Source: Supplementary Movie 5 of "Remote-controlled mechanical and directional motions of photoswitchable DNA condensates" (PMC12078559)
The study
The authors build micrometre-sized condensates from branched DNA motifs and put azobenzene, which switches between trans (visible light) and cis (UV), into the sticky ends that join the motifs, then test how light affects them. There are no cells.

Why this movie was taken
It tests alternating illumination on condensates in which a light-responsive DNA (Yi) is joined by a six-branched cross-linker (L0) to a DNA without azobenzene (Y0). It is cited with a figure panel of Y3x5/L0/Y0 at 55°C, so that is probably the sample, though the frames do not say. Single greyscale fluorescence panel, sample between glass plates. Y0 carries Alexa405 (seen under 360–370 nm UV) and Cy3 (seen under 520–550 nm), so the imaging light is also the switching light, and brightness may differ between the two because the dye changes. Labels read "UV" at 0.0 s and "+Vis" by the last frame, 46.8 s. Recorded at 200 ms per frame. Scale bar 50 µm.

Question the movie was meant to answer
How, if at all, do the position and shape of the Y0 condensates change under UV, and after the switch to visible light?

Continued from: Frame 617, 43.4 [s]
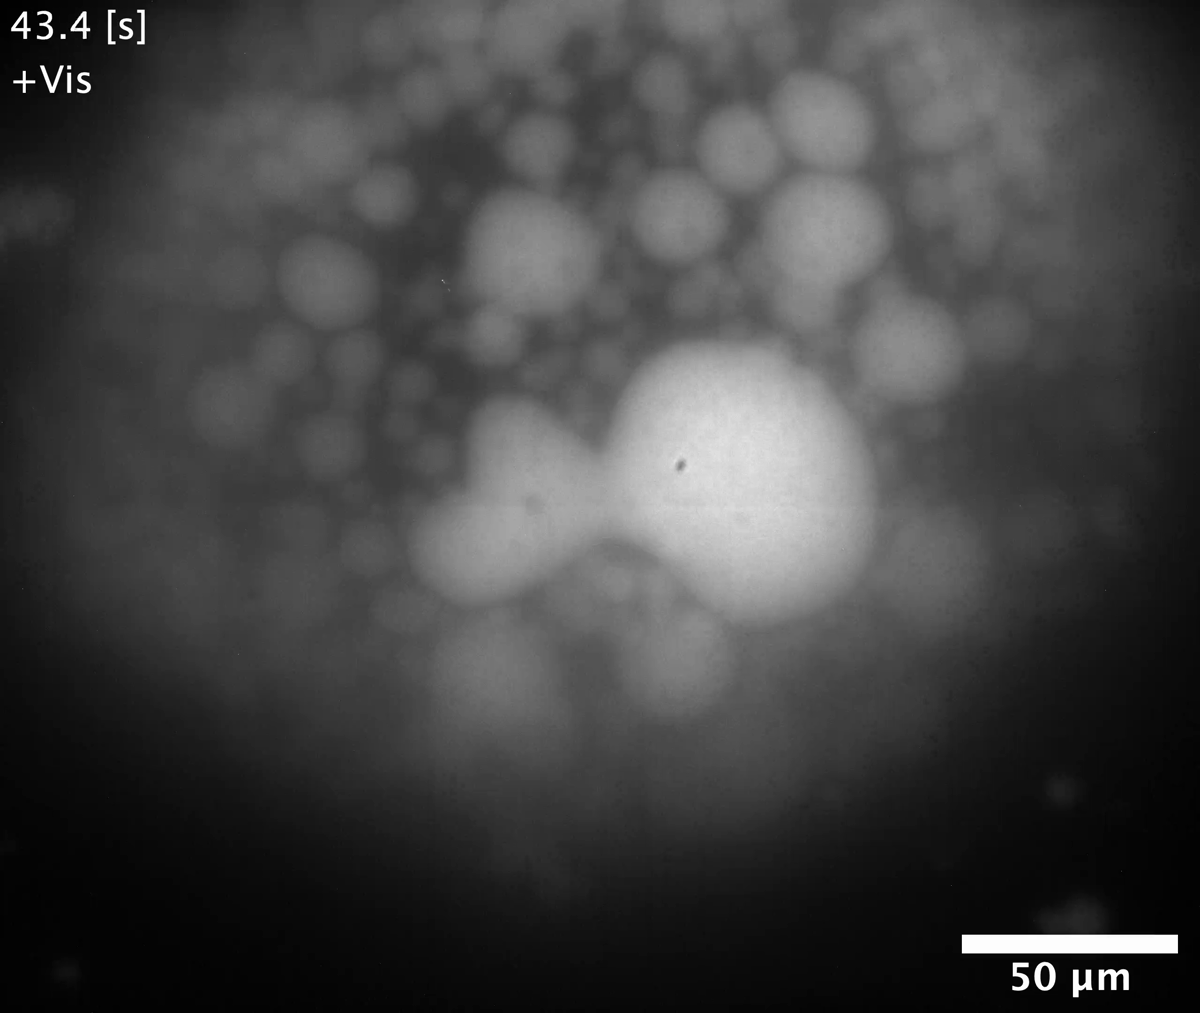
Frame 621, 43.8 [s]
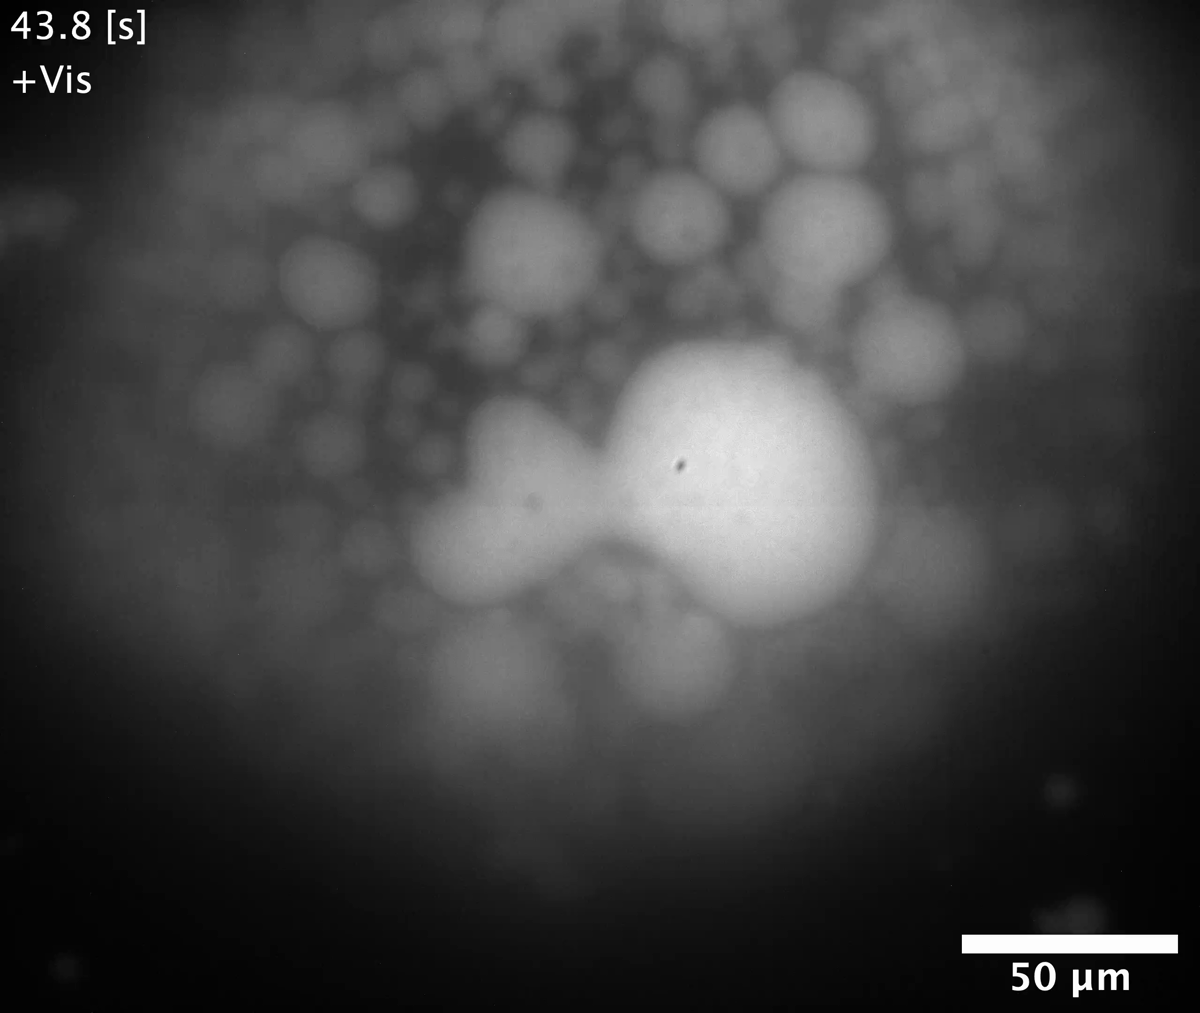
The Yi body probably goes on contracting slowly. Left-flank Y0 droplets sit about 0.2-0.8 µm further in than 0.4 s earlier and right-flank droplets up to about 0.3 µm, while the upper ones stay put. That is more than the preceding pace would give, but the compressed recording releases slow motion in steps, so it probably includes movement held back just before rather than a burst. It does show that Yi has neither stopped nor gelled. Outside the haze, the material at the upper left may creep inward by about 1 µm, hinting that weak flow persists there, though its blurred outline makes this uncertain.

The large Y0 body keeps its neck and fork. Its signal rises briefly by about 7% and is already falling back, with the surrounding haze brightening and fading together with it. Y0 condensing would have darkened the haze, and motifs could not enter so large a body this quickly; lamp or exposure flicker is more probable.

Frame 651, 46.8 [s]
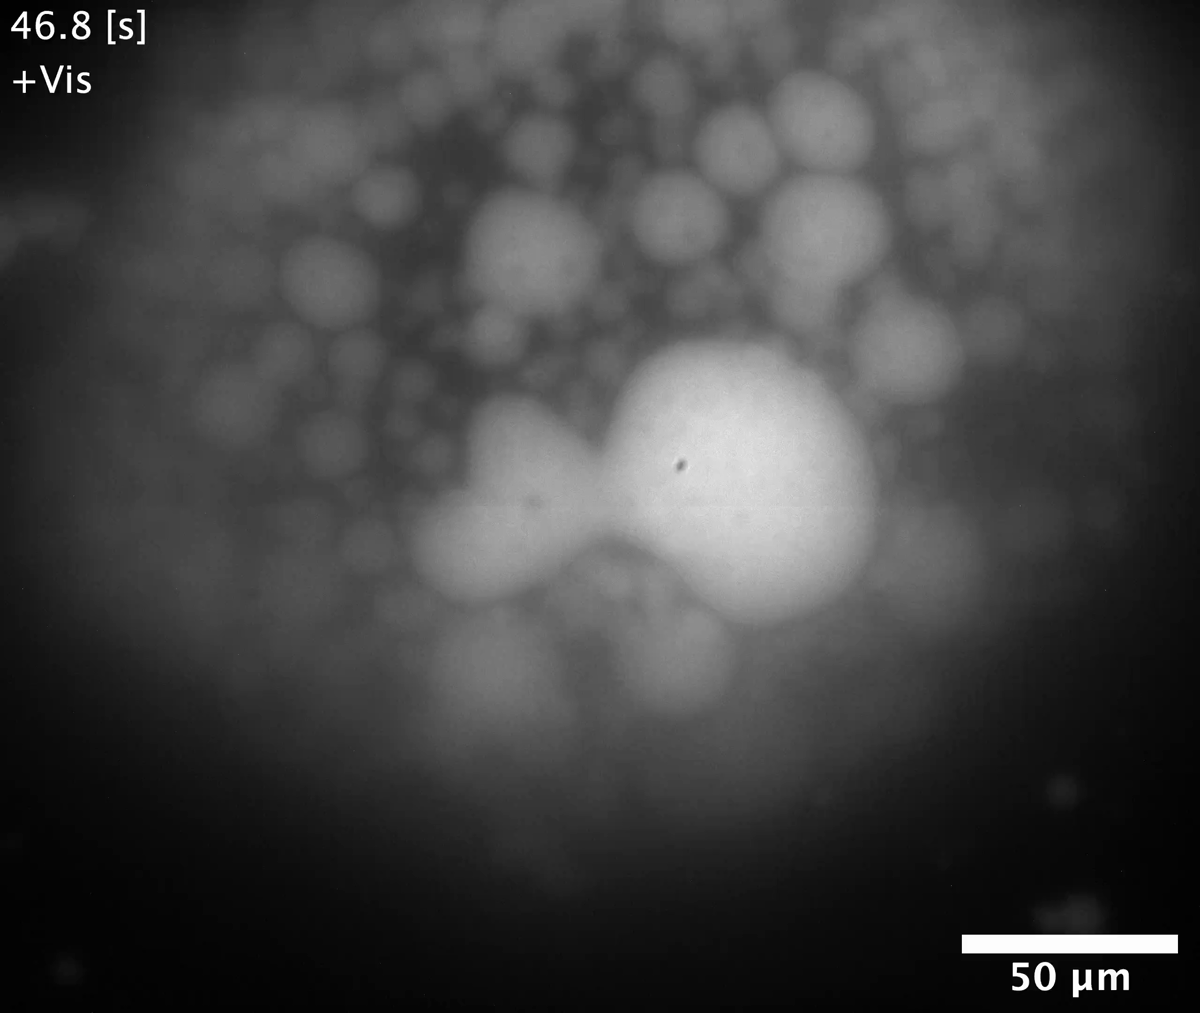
The Yi body has probably almost finished contracting under visible light. Over 3 s, left-flank Y0 droplets move in by only about half a micrometre, the lower droplet beside the broad lobe rises by about as much, and the upper droplets stay put. Outside the haze, the upper-left material still comes in by about 2-3 µm while the small lower droplets hardly move, so weak flow persists there unevenly. This fading fits a viscous body nearing its rounded form, although slow stiffening cannot be excluded.

The large Y0 body keeps its neck, fork and inclusion spacing, and its crowded neighbours show no clear fusion. Across the movie, Y0 droplets spread under UV and gather under visible light, while their shapes change little and slowly. That fits Y0 being carried by a light-responsive Yi that stays fluid in both states, but with Yi unlabelled and no azobenzene-free control here, light-driven convection remains possible.

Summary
Y0 condensates are DNA liquids whose motifs join through reversible sticky ends and carry no azobenzene. They probably sit in or against an unlabelled Yi body, linked by L0. UV-made cis azobenzene should weaken Yi's bonds, and visible light should restore them. Under UV, Y0 droplets on the left, right and lower flanks began to move outward between 0.2 and 0.4 s. They were fastest at once, at about 8-13 µm per second at the margins, and slowed throughout, to roughly 1 by 12-18 s. The field stretched by about a quarter sideways but only a tenth vertically, as the upper droplets and the large forked body moved little. This suggests that Yi softened and spread, dragging Y0 with it. The clock restarted with visible light, after an unrecorded gap. The droplets then converged almost equally in all directions, at a steady 1.4% per second until about 7.4 s, then ever more slowly until almost finished at 46.8 s, by when spacings had shrunk by about a quarter. Outer droplets lost focus, probably as Yi retracted and thickened. Y0 stayed condensed throughout. The large body stayed about 124 µm long through recorded UV, then shortened to about 118 µm across the gap and 108 µm under visible light, while its neck thickened. No droplets clearly fused or split.

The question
Y0 droplets move apart under UV and gather under visible light, while their shapes change little. The movie answers clearly for position: compare UV 0.2 with 12.2 s, and visible 0.2 with 23.0 and 46.8 s. Movement in opposite directions rules out stage drift as the sole cause, although some drift may add to it. It answers partly for shape: some droplets are oval during UV flow and rounder after it, and the large body shortens only once the stretching has weakened. Its own surface tension could do that without light acting on Y0. Other Y-motif droplets, near their transition temperature, relax at about 0.9-26 s per micrometre of size (PMC10044877), so a body this large should take about a minute or much longer. The mechanism remains inferred, because Yi is unseen, the sample's identity is only probable, and light-driven convection is not excluded. This single cycle cannot show repeatability, but in Supplementary Movie 6 a droplet-filled body spreads under UV and shrinks under visible light repeatedly, with weaker changes in the last cycles.

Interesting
Y0 neighbours crowd together under visible light without clear fusion. A thin Yi film, stabilised by L0, might separate them, they may overlap at different depths, or fusion may simply be slow (low confidence). Confocal imaging with labelled Yi, varying L0, would tell.

Faint dark spots inside the large Y0 body travel with its lobes under visible light (visible 4.2, 23.0 and 46.8 s), unlike the fixed black speck, so they belong to the sample. The one in the forked lobe is already visible late in UV (18.0 s). They could be trapped Yi or solution (moderate confidence that they are inclusions, low on content). Two-colour imaging would identify them, and whether UV changes their size would test for Yi.

Spreading is lopsided, whereas contraction is nearly uniform. UV-softened Yi may wet the glass unevenly or be held at one side, while restored tension pulls on the whole body (observation fairly sure, cause a guess). Following Yi's edge directly, on treated and untreated glass, would test this.

Droplets beyond the haze also drift inward late (39.4-46.8 s). Yi may extend further than it appears, or its retraction, or heating, may set the solution flowing (observation fairly sure, cause unknown). Tracer beads outside Yi, with an azobenzene-free control under the same light, would separate these.

